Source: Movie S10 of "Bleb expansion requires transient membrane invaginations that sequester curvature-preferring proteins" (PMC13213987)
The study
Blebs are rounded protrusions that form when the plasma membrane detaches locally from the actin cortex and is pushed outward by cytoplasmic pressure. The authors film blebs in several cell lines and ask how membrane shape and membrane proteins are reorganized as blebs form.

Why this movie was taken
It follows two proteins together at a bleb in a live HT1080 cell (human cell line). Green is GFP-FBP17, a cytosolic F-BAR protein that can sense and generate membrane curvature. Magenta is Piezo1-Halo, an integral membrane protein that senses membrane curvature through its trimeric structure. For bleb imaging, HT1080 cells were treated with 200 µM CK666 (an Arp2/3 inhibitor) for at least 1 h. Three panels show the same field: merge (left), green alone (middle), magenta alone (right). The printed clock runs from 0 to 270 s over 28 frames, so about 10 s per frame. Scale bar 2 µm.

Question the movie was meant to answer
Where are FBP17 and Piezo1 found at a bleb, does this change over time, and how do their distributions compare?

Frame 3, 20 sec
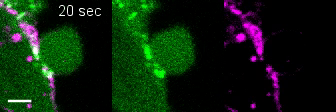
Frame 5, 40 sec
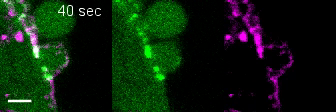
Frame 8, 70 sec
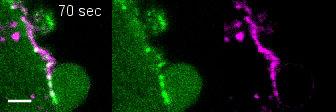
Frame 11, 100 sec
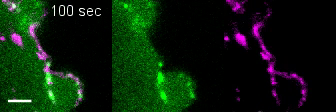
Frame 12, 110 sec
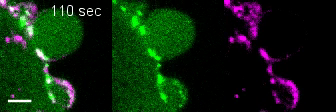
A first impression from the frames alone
Neighbouring retracting blebs regain different protein mixtures. Seen: the first bleb regains a clear Piezo1 rim with little FBP17, whereas the second shrinks to a remnant with strong FBP17 patches and only faint Piezo1. Inference: if surface loss alone concentrated resident Piezo1, the second bleb should also have gained a strong rim. Its dome may have started with little Piezo1, while FBP17 could be recruited from cytosol to any wrinkle. The mixture on retraction may therefore keep a memory of where the dome's membrane came from.

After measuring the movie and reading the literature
One shrinking bleb briefly lacked Piezo1
In one cell, one of seven shrinking blebs (round membrane bulges) still lacked the channel protein Piezo1 when last seen, but another bleb at the same site began about as empty and filled within 30 seconds, so timing or the imaging plane may be the reason.

The decisive tests, Piezo1 per membrane area in three dimensions and photoconversion, cannot be run on this single-plane movie. What follows describes seven blebs of one cell.

The reader compared two neighbours. The first (A) regained a Piezo1 outline with little FBP17; the upper one (B) became a remnant with FBP17 patches and faint Piezo1. The difference is seen: rim Piezo1 reaches 52 grey levels in A at 50 s and 8 in B at 80 s, and moving the outlines does not close the gap. Its size is uncertain, because the magenta black level is clipped: with a hidden offset of 60 levels the ratio changes from 0.15 to 0.61.

B has the lowest Piezo1 of seven and A the lowest FBP17; B's FBP17 is itself second lowest. Aligned on greatest area, B matches two of six others at +20 s (E, G), then lags all six at +30 s, its last frame. A new bleb covers the site at 90 s, so whether B would have filled is unknown.

Bleb E formed at the same site, began about as empty, and was still at 5 at 190 s with FBP17 patches. It reached 65 by 220 s. So an empty start does not fix the outcome in the one same-site case. Starting and final Piezo1 correlate weakly across seven blebs (Spearman 0.61, p=0.15; 0.37 without B). 'Memory' is therefore not supported, but not excluded.

E's rise from 200 to 220 s came at near-constant area, which argues against shrinkage alone. Two measurements weaken that: the 2.6-fold rise falls to 1.5-fold with a 60-level offset, and FBP17 also rose 1.4-fold, as movement into focus would give. In movie S11 PD-L1 also rises on retraction. My preferred account, that B was caught early, at a section missing most of its neck, stands at about 55%; the route by which Piezo1 arrives is inferred.

FBP17 led Piezo1 beyond outline jitter in five of seven blebs, but each lag is shorter than a frame, so the order is unresolved.

The paper shows bleb C of this movie in Fig. 4C, with Piezo1 visibly back on the dome, and says curvature-preferring proteins redistribute along the membrane on retraction. Fig. S2K has mean surface FBP17 near flat. Earlier work reports Piezo1 sorting differing between tense and floppy blebs, and modelling predicts wrinkled retracting blebs. None of four other movies opened carries both proteins. What is left as new is small: unequal Piezo1 return, in one of seven blebs.

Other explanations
1) Dome composition keeps a memory of its membrane's origin: about 15%. For: starting and final Piezo1 correlate weakly over 7 blebs (Spearman 0.61, p=0.15; C and D start at 5, end at 106-110). Against: without B it is 0.37, p=0.47; E starts at 0-1 and reaches 65, F starts highest (10) and reaches 61. Starts sit at the clipped black level, so this is weakened, not excluded.
2) Surface loss alone concentrates resident Piezo1, with B lower: about 15%. For: a hidden offset of roughly 50-75 levels would reconcile A, C and D with area loss (my estimate from a check, spherical uniform domes); PD-L1, not curvature-sorted in this paper, also rises on retraction in S11. Against: E at near-constant area, itself open to the focus objection.
3) A different local state at B (tension, cortex, wrinkling) favouring FBP17: about 15%. For: lowest Piezo1 of 7 at +30 s. Against: B's FBP17 is second lowest.

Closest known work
Nearest: PMC13213987 (source; opened, most of text): same cells and proteins; states that curvature-preferring proteins redistribute along the PM on retraction. Left over: unequal timing or extent among neighbouring blebs, counted here in 1 of 7. PMC9719557 (opened, bleb passages): tethers from tense blebs carry less Piezo1 than from floppy blebs; supports state-dependent sorting, no bleb cycle and no FBP17. PMC4632591 (opened, selected passages): model in which faster cortex than membrane shrinkage wrinkles a retracting bleb; no proteins. PMC7817837 (abstract only): calcium and cytoplasm differ between expanding and retracting blebs. Seven searches found no paper on unequal Piezo1/FBP17 recovery between neighbouring blebs.

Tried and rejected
Bleaching and saturation: not the cause. Polygon placement: does not remove the A/B gap. General defocus: FBP17 patches on B are sharp, but its neck is mostly out of plane. Start-to-end Piezo1 correlation: not significant with 7 blebs. FBP17-first order: below frame interval, not claimed. E's 190 s area: clipped, so its earlier near-constant area is not used; only 200-220 s is. Fixed-threshold FBP17 spot fraction: unstable when cytosol signal falls late. Total Piezo1 as proof of import: not used, inflated by black clipping. S11 as a passive-marker control: rises in both channels and includes the base, so not decisive.

